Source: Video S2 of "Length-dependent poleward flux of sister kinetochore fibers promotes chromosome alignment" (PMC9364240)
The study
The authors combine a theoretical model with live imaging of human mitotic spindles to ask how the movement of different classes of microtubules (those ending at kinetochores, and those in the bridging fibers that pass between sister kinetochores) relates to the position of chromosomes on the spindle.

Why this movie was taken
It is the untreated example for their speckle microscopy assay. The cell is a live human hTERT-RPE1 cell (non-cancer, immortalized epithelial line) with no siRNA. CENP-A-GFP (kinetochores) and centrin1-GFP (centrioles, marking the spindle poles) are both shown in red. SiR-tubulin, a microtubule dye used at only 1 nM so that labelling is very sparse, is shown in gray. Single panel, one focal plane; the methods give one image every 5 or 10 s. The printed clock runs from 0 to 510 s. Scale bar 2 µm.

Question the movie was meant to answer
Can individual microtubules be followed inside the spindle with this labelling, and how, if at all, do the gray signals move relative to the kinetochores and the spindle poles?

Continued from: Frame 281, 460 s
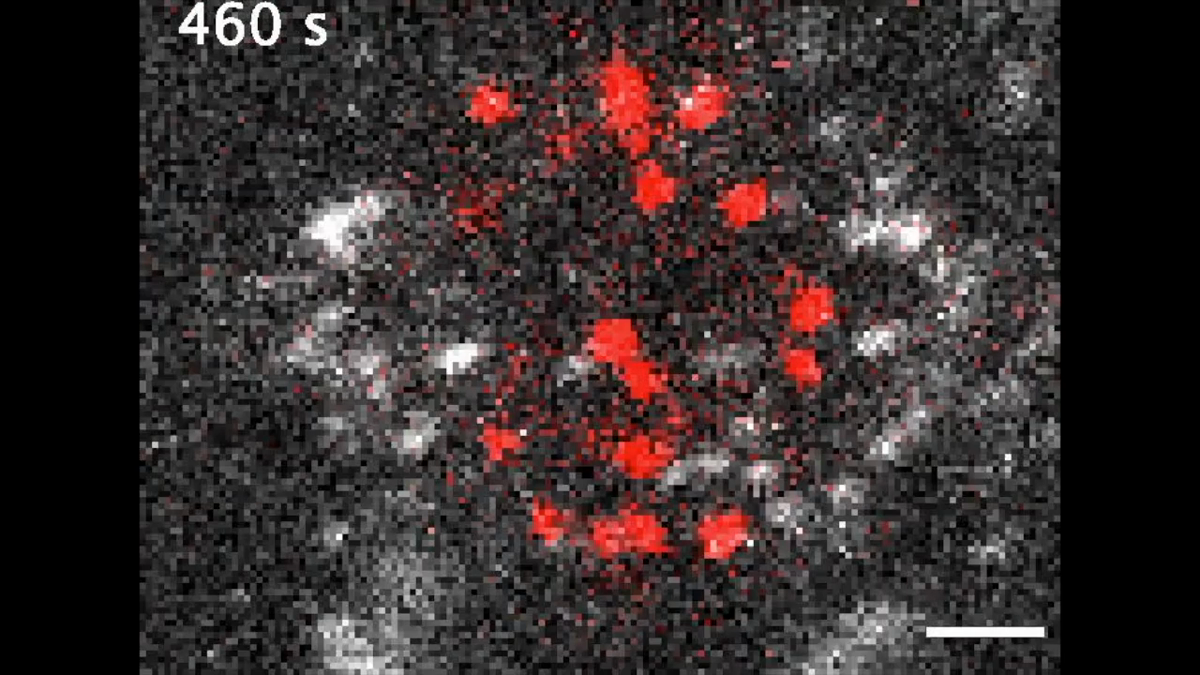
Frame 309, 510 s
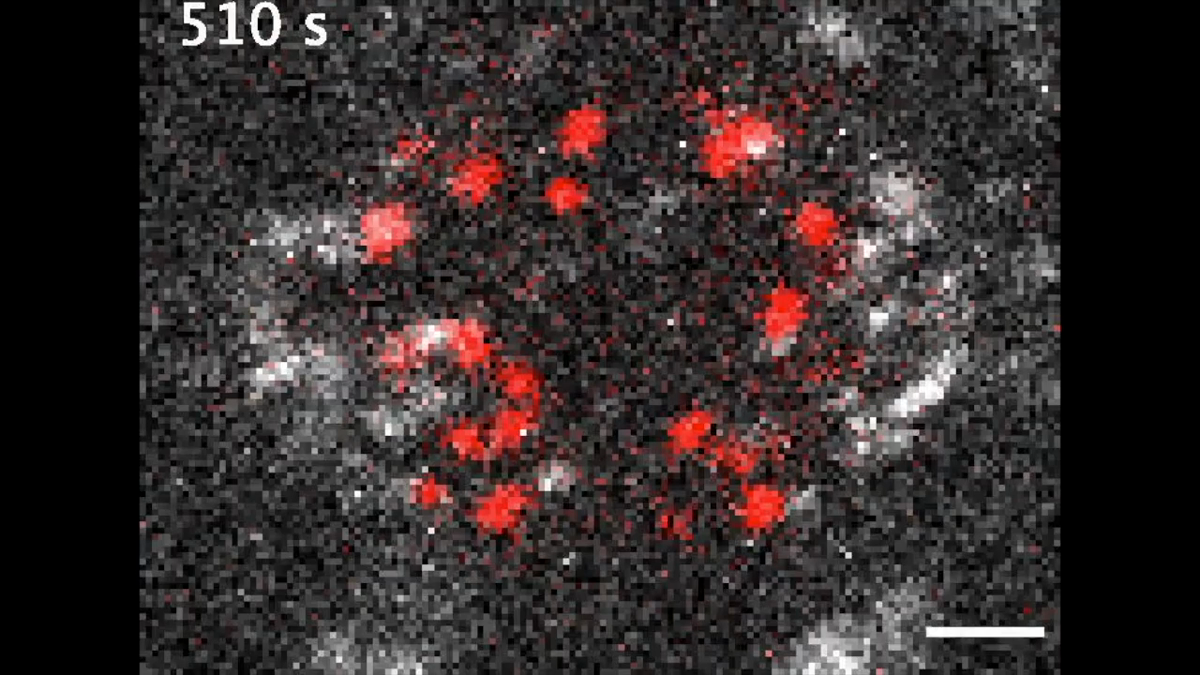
The spindle is now in full anaphase: all but a few ambiguous CENP-A spots fall into two groups, leaving the equator nearly empty. Probably separase has cut the remaining cohesin, so k-fibers no longer pull against a sister. The upper pair that lagged has caught up, widening steadily from about 1.6 to 4.3 µm since 460 s, roughly 3 µm/min, much as the mid-plate pairs did earlier. One group travels 1.5-2.5 µm, the other mostly 0.7-1.2 µm; without clear pole centrin, spindle shift and pole separation cannot be subtracted. One kinetochore in the slower group goes about 1.2 µm back toward the equator until 500 s, then turns poleward, unless focus swapped it.

A SiR-tubulin speckle beside a leading kinetochore creeps about 0.4-0.5 µm poleward by 480 s while that kinetochore moves about 0.9 µm, closing the gap. If they share a k-fiber, flux and tubulin loss at the kinetochore both contribute, but the mark lies slightly to one side. A few speckles remain between the groups, where bridging microtubules would persist.

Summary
This RPE1 spindle holds paired chromosomes between two poles about 13 µm apart (0 s). K-fibers pull sisters in opposite directions, and bridging fibers link sister k-fibers. In human spindles generally, motors slide antiparallel bridging microtubules, and crosslinkers pass some of that movement to k-fibers.

Through metaphase the chromosomes oscillate while sisters stay paired. Many shift together at 0-40 and 80-110 s, then move more independently from about 120 s. The plate repeatedly loosens and tightens around the equator (for example 220 and 330 s), probably because k-fibers switch between growth and shortening while centering forces act on them. Against these micrometre-scale movements, most followed SiR-tubulin speckles creep only 0.1-0.6 µm poleward, suggesting that chromosomes move largely by adding or losing tubulin at kinetochores.

Anaphase starts mid-plate at about 430-440 s and reaches an upper pair about 10-20 s later; both then part at roughly 3 µm/min. By 510 s two CENP-A groups flank a nearly empty equator. Separase cutting cohesin is the probable trigger, though nothing here reports it.

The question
Partly. Sparse labelling lets some SiR-tubulin speckles be followed for about 10-40 s, but most soon disappear, and overlapping fibers make assignment uncertain. The better tracks move poleward at roughly 0.3-1.2 µm/min, compared with a flux of 0.8-1.5 µm/min cited for human spindles (PMC12935310). Across the metaphase frames, speckles in the two halves drift apart by about 0.1 µm per 10 s on average, so net flow is poleward, at least about 0.3 µm/min per half. Speckles are not simply carried with kinetochores: kinetochores retreat from them (110-120, 130-150, 290-330 s) or catch up with them (80-120, 230-260 s). The clearest approach to a pole is at 290-330 s, about 0.35 µm with the pole still. A faster step at 160-190 s passes a nearly still kinetochore, but the pole ahead also moved outward. Some speckles barely move. The bridging candidate of 80-100 s never crossed the equator and became a k-fiber candidate at 120 s, when a pair arriving from the other half reached it, so this movie cannot compare bridging and k-fiber speeds. Intermittently unclear poles weaken pole-relative measurements.

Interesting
1. Leading sisters often reverse first, and the centromere then relaxes (100-110, 250-270, 380-400 s). In RPE1 cells about two thirds of reversals start with the leading sister (PMC12935310), though stretch alone does not explain all switching (PMC4764575). I am moderately sure here; tilt could mimic it. Test: track both sisters in 3D with an EB-protein marker, and perturb the kinesin-8 Kif18A.

2. Neighbouring pairs mostly move together at 0-40 and 80-110 s but in opposite directions at 120-160 s. Crosslinks between adjacent fibers may couple them intermittently, as others have proposed for correlated neighbours (PMC12935310). I am fairly sure of the motion, unsure of the cause. Test: correlate pair movements with distance, then deplete PRC1 or ablate one k-fiber.

3. Sister separation looks slightly staggered, beginning mid-plate near 430-440 s and in an upper pair near 450 s, at similar speed afterwards. Cohesin cleavage may be staggered, or k-fiber pulling may differ between pairs. I am moderately sure of the delay, because crowding makes some pairings uncertain, and unsure of the cause. Test: fast 3D imaging with a separase sensor.

